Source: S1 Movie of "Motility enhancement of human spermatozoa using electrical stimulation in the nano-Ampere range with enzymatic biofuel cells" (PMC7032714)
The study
The authors place enzymatic biofuel cells (a glucose oxidase anode and a bilirubin oxidase cathode) in culture dishes to pass small currents through the medium around human sperm, and test sperm viability, motility, tyrosine phosphorylation and acrosome status.

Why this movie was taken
It is the control, sperm with no electrical stimulation, for comparison with movies of sperm stimulated at 112 and 250 nA/cm². Semen was prepared by routine methods including swim-up, and sperm were kept in Ham's F10 with serum protein substitute. It is a single field from a computer-assisted sperm analysis (CASA) system: positive phase contrast, 10× objective, no fluorescent marker. The red and blue lines and yellow circles are overlays, apparently from the CASA software; the paper does not give their colour code. Whole tracks are already drawn in the first frame. Frame interval and incubation time are not stated for this clip. Scale bar 100 µm.

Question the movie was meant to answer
How do unstimulated sperm move, how far, and along what kind of path?

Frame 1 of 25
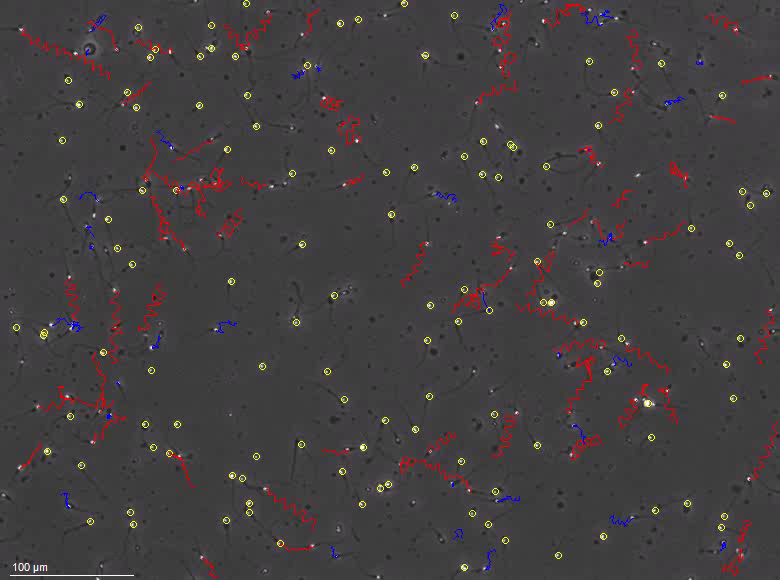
These are human sperm in unstimulated medium, each a small head pushed by a flagellum roughly ten times its length. From other work, axonemal dyneins bend the flagellum using ATP from midpiece mitochondria and from glycolysis along the tail, while bicarbonate, cAMP/PKA and calcium entry through CatSper tune the beat. Each bending wave also swings the head sideways, so a progressive cell follows a zigzag around its average path. The experiment asks whether small currents change this motility; this field is the baseline.

The population is mixed. Some sperm make regular zigzags spanning up to roughly 50–60 µm, consistent with a sustained, fairly symmetric beat; the longest line, at the upper left, carries two heads and is probably two cells' paths joined end to end. Others have folded, tangled tracks, perhaps from turning or a more asymmetric beat, though path shape alone does not establish hyperactivation. A further group has only short, crooked tracks, suggesting beating with little net progress. Many circled heads, several with visible tails, have no evident track and are probably the cells scored immotile; they could be dead, quiescent or stuck to the glass. Tracks point in many directions, which argues against bulk flow carrying the cells. Because the software drew whole tracks in advance, they summarise the clip; the coming frames must show the actual swimming.

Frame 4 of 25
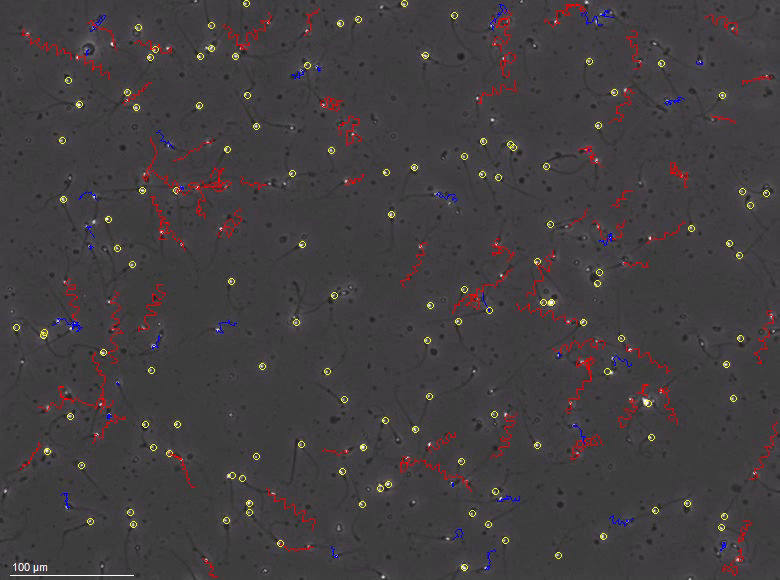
The progressive sperm are now seen swimming along the tracks drawn in advance, so those lines are real paths. Heads that began at one end of a zigzag have mostly moved inward by roughly 3–8 µm. One cell in the left part of the field swung its head to one side and then partly back across its path while gaining about 8 µm, its tail trailing behind. This fits a travelling flagellar bend: at this scale viscosity dominates, so each sideways push of the tail swings the head the opposite way, and the wave's net thrust carries the cell forward. Neighbours advance in different directions, further evidence against flow.

The flagellum itself is clearest at the bright clump in the right half. A sperm with its head against the clump sweeps its tail from pointing straight outward to slanting downward, so it is beating or pivoting actively while probably held by contact.

Sperm with short, crooked tracks shift only a few µm at most, so any beating yields little thrust. Most circled heads stay put, though one or two shift slightly, perhaps from a twitch or a loose tether. Immobility alone does not mean they are dead. Without the frame interval, none of this gives a speed.

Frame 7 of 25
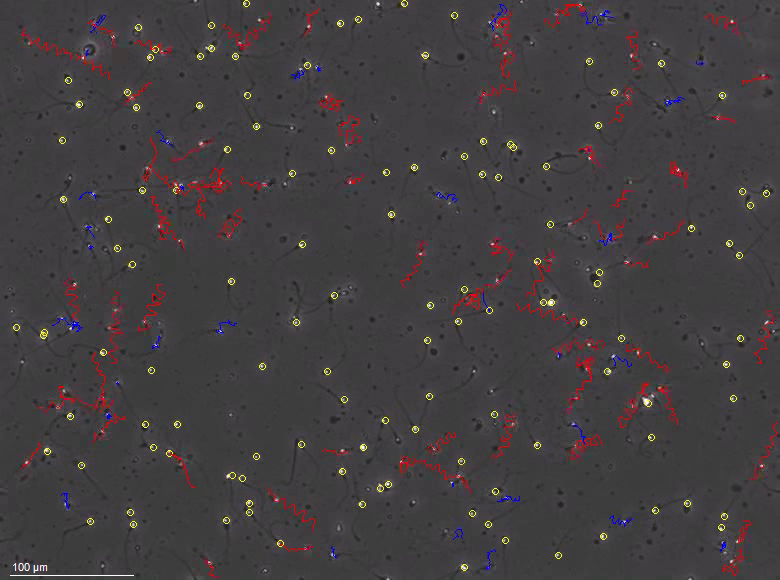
The progressive sperm keep swimming at about the same pace as before, most gaining another 3–7 µm, so the energy supply and dynein activity driving their tails show no sign of flagging over this short interval. Extended over the whole clip, that rate roughly predicts the longest tracks already drawn. Two neighbours in the right half set off end to end in opposite directions. One of them gains about 2 µm, then about 4 µm, then swings its head some 5 µm sideways with almost no forward gain, as expected if head swing and forward progress alternate within each beat.

The sperm at the bright clump slides its head about 4 µm around the clump while its tail swings on to point downward, so its flagellum is plainly active although it gains little distance.

Some swimmers lie outside the overlays. Two uncircled cells move off any drawn line, one toward the start of a track, and their heads alternate between bright and dim, one to a diffuse halo. In other work human sperm heads change brightness and switch contrast as they rotate (PMC10729817), so these cells are probably rolling or tilting; the tracks may undercount motile cells.

Sperm with short tracks still gain little ground, and nearly all circled heads hold position with no clear change in their visible tails.

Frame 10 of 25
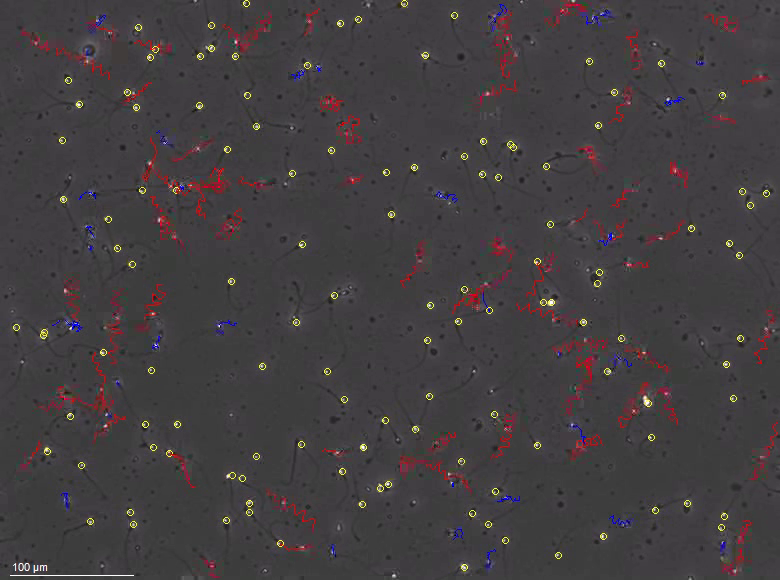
The progressive sperm keep swimming at a similar pace, most shifting about 3–7 µm, so their beat remains productive. Beside the bright clump in the right half, two sperm head outward on diverging paths, as self-propelled cells would. Below and to the left of them, another sweeps its head about 8 µm across its path and partly back while gaining only about 5 µm, showing how much of the zigzag's length is side-to-side swing. A nearby slow swimmer with its tail trailing gains only about 3 µm or less, so its beat probably yields less thrust.

Many circled heads have tails that hold the same straight or curved outline. A live sperm stuck by its head should still lash its tail, so these flagella are probably arrested, perhaps from ATP loss or membrane damage, though viability is not shown.

The uncircled sperm on the left that had become a halo brightens again in the first step and then blurs into compression among drawn lines, so its dimming was brief. That favours a rolling or tilting head over a cell that left the focal plane. The other uncircled sperm reaches the start of a drawn track, so the software probably picked it up late rather than missing it.

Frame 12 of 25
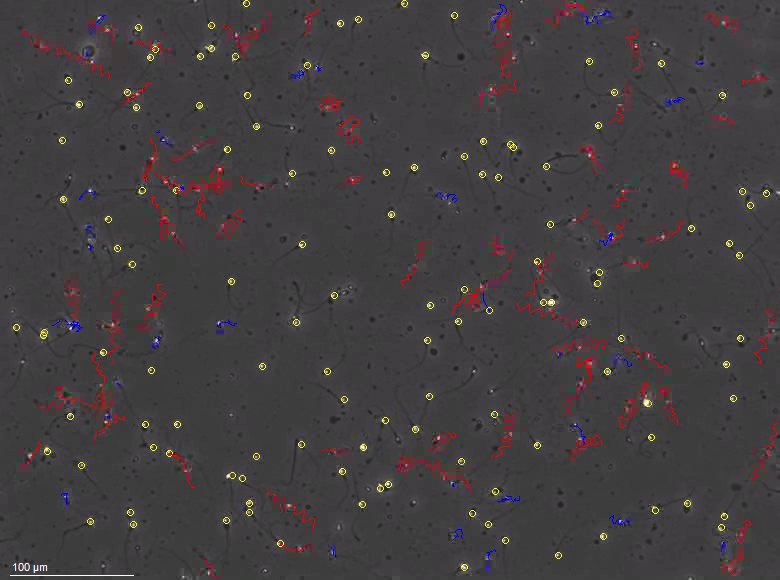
The faster sperm keep swimming, and their progress within a beat is again uneven. The swimmer to the right of the bright clump moves about 6 µm in the first step and barely in the next. Near the centre of the field, another does the reverse, holding almost still before gaining about 7 µm. Sperm out of step like this are probably each at a different phase of their own flagellar wave, whereas drift would carry them together. The swimmer leaving the clump on its left gains about 6 µm.

The clump itself goes from elongated to rounder as a head that bulged from its upper edge starts to part from it. One of the overlapping sperm is therefore probably swimming free, perhaps the cell whose tail swept around the clump earlier, although I cannot follow that cell without a break.

Near the centre, two uncircled sperm with visible tails stay in place, with no clear change in tail shape. The circles therefore miss some non-progressing cells, just as the tracks miss some swimmers, so overlay counts only approximate the motile fraction.

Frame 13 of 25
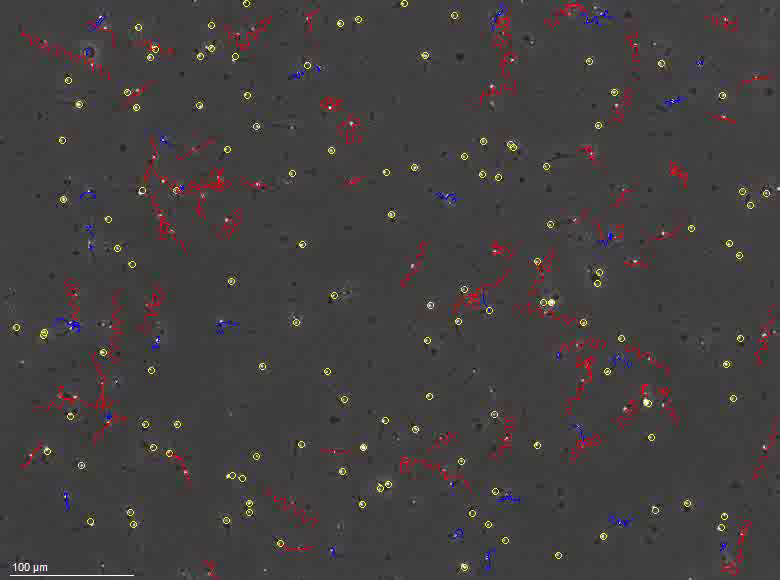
The sperm go on swimming with no visible change of behaviour. Over this single short step, most tracked swimmers shift their heads by only about 1–3 µm, and several barely move. One in the upper right moves about 3 µm along its zigzag, while a swimmer in the right half shifts about 2 µm, mostly across its path. Such small steps probably sample only part of a beat cycle, so an almost still head need not mean an arrested flagellum. The circled heads hold position.

Nearly all tails fade at once, in motile and immotile cells alike. This is video compression rather than tail loss or a change in beating, so flagellar activity cannot be judged here. The bright clump looks somewhat elongated, but a small separate head now sits just beyond its upper edge, about 8 µm from the clump's centre, which supports a sperm working its way out. The swimmer to the left still moves away, by about 2–3 µm.

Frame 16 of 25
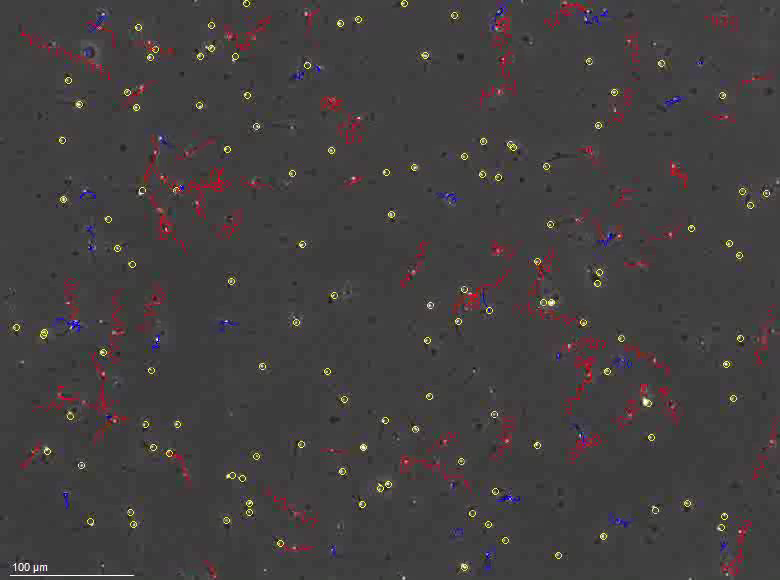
The progressive sperm keep up productive beating, most heads shifting another 4–8 µm. Below the middle of the right half, the swimmer to the right of the bright clump gains about 7 µm in small outward steps, while its neighbour to the left of the clump shifts mostly across its track and gains little distance from it. One head is thus translating while the other is mainly swinging, as expected if their flagellar waves are independent.

In the upper right, a head inside a folded track becomes distinct and stays so, while another sperm below it fades as it moves. Human sperm heads are flattened, and in other work they change brightness as the cell rolls; rolling or small focus changes could explain both cases, though compression may contribute.

The circled heads hold position, so no non-progressing cell visibly resumes swimming. The population remains split between sustained swimmers and cells producing little or no thrust.

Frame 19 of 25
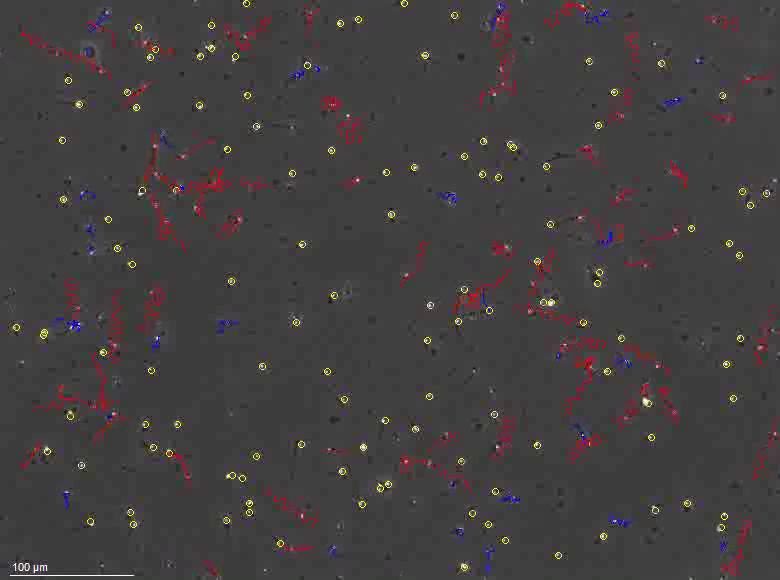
The progressive sperm keep swimming, most gaining about 3–7 µm, so nothing suggests that the ATP supply or dynein-driven beat is failing. Their progress remains uneven. In the centre, one sperm moves about 6 µm toward the end of its zigzag in the first two steps, then nearly stops. Just to its right, a sperm on a compact, folded track moves little at first, then jumps about 5 µm sideways. Its flagellum is evidently active, so a compact track does not mean a weak beat. More likely, its thrust is being spent on turning or head swing, although the flagellar waveform cannot be resolved.

A sperm head emerges clearly from the upper side of the bright clump and reaches about 17 µm from its centre, following a short drawn track. A sperm can thus free itself from such a cluster, and the clump holds at least one motile cell. The swimmer to the right of the clump makes most of its gain in the first step, while its neighbour on the left hardly moves until a sideways shift of about 3 µm in the last step. These short pauses fit phases of the beat better than lasting arrest.

An untracked bright head shows briefly at the upper left edge. The circled heads again stay put, and none visibly regains motility.

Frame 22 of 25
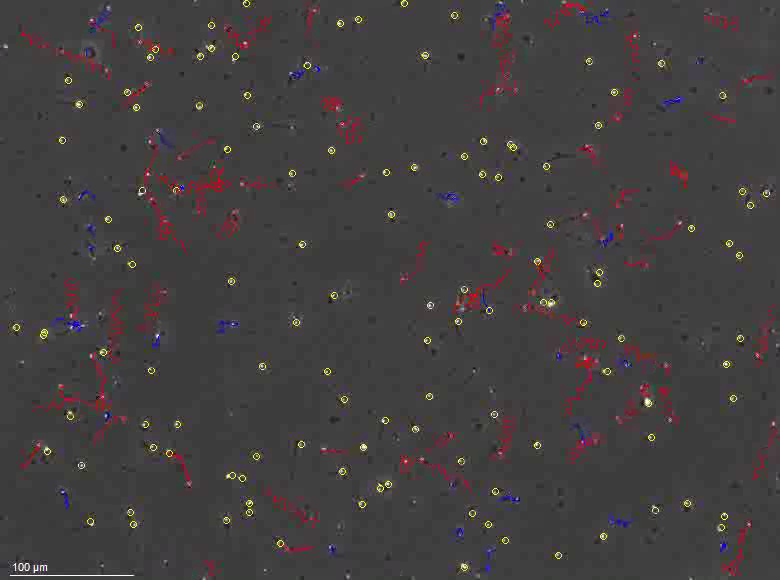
The progressive sperm keep swimming at their earlier pace, most gaining about 4–7 µm, and several are now near the ends of their tracks. Near the upper left, two neighbours on adjoining paths take turns: one makes most of its gain early, while the other hardly moves forward and then advances in the last two steps. That again fits flagella beating independently.

Lower on the left, a sperm on a broad zigzag swings its head about 10 µm sideways in the first two steps, then almost stops, with little forward gain. Its flagellum is clearly active, so this is probably one half of a beat cycle, with the pause near the turning point. A sperm on a short track near the lower left gains about 3 µm, probably because its beat gives less thrust. The sperm that emerged from the bright clump swings sideways and back by about 6 µm instead of swimming straight off, so it is free to move but makes no further progress from the clump.

At the upper left edge, the untracked head glimpsed a little earlier fades and then returns a few µm farther into the field, so it is probably a sperm swimming in and another cell the overlay misses. The circled sperm stay put, with no visible recovery of motility.

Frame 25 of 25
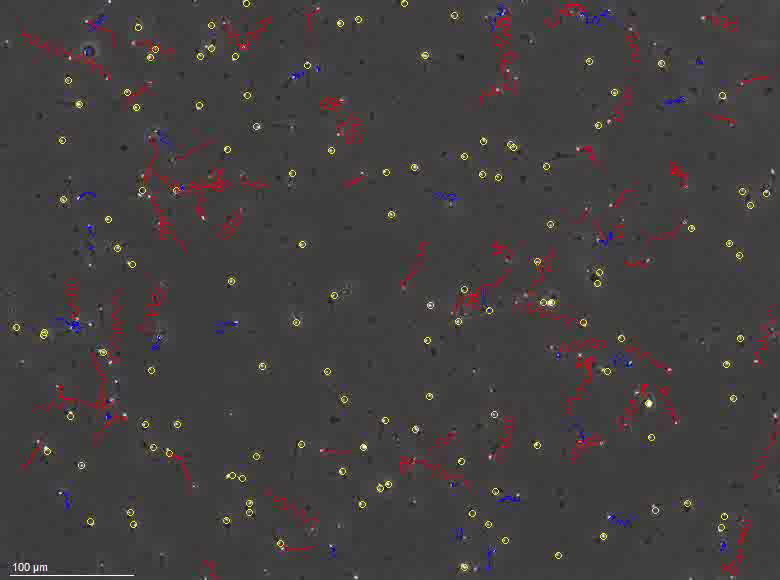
The progressive sperm end the clip still swimming, most gaining another 3–6 µm, so the beat shows no sign of failing. Well below and to the left of the clump, a sperm on an upright zigzag swings its head about 8 µm sideways, mostly in the first two steps, then slows near its turning point with little forward gain. The swimmer to the right of the clump gains about 5 µm outward. The head that emerged above the clump moves about 6 µm around it rather than away, so this sperm is active but spends its beat on turning or swinging; it may still be loosely tethered, which is a guess. The clump itself rounds up, perhaps because overlapping sperm have shifted, though compression remains possible.

The untracked head at the upper left edge moves another 4 µm or so, supporting active swimming. Circled heads stay put.

The unstimulated baseline is therefore mixed: self-propelled sperm on zigzags tens of µm long, active cells on compact paths, and many non-progressing cells, none seen to regain motility. Viability, capacitation and true speed remain unknown here.

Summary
A human sperm swims by sending dynein-driven bends along its flagellum. In viscous medium these bends give forward thrust and swing the head sideways, making a zigzag.

From frame 1 to frame 25 the progressive sperm swam continuously along the pre-drawn paths in many directions. Pauses and jumps came out of step between neighbours (frames 7, 12, 16, 22), fitting independent beating rather than flow. Typical gains per three frames stayed near 5 µm throughout, so energy supply was probably adequate over this short clip. Other sperm stayed active on compact tracks, spending movement on swinging or turning (frame 19). At the bright clump one sperm swept its tail through most of a right angle (frames 1–7), and a head later came free of the clump (frames 12–19) but then swung around it rather than swimming off. Many circled sperm never moved on, and tails readable up to frame 12 mostly held their shape, suggesting arrested axonemes.

Times are frame numbers only, because the frame interval is unknown.

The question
The movie answers this partly. Path type is clear: unstimulated progressive sperm follow zigzags or smoother, nearly straight lines, while others fold their paths into compact tangles or barely advance. Among 28 sperm that could be followed nearly throughout and that netted more than 15 µm, net displacement was roughly 15–50 µm (median about 30), or about 0.4–0.8 of the frame-to-frame path. Many cells made no progress: about 115 heads are circled, and most of these stayed within about 1 µm while they could be checked (frames 1–12).

Speed and beat frequency cannot be obtained without the frame interval. Compression hides tails from frame 13, and overlays miss some swimmers and some immotile cells, so motile fractions are approximate. One control field cannot show any effect of stimulation.

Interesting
1. Some sperm advance 20–35 µm on nearly smooth paths while others zigzag strongly (frames 1–25), and some heads flash bright and dim as they swim (frames 4–9). Differences in beat amplitude, asymmetry or rolling could explain this; in mouse sperm, cyclic head brightening accompanies rolling, which lets an asymmetric beat give a straight average path (PMC4354980). I am confident of the path difference, not its cause, since frame sampling may alias the swing. High-speed imaging of flagella would test it.

2. Compact, folded tracks contain active heads (frame 19), and one active sperm lingered at a clump (frames 1–25). They could reflect early hyperactivation, turning or loose tethering to the glass or to other cells. Activity is clear; hyperactivation is a guess. Test with high-speed waveform analysis, calcium imaging, a CatSper inhibitor and non-stick coverslips.

3. Many non-progressing sperm hold straight or curved tails without visible beating (frames 1–12), and none visibly recovers. They could be dead, ATP-depleted or alive but quiescent. I am fairly sure of the arrest at this resolution, unsure of viability. Test with a membrane-integrity dye and ATP assay, then a phosphodiesterase inhibitor to see whether live cells resume beating.

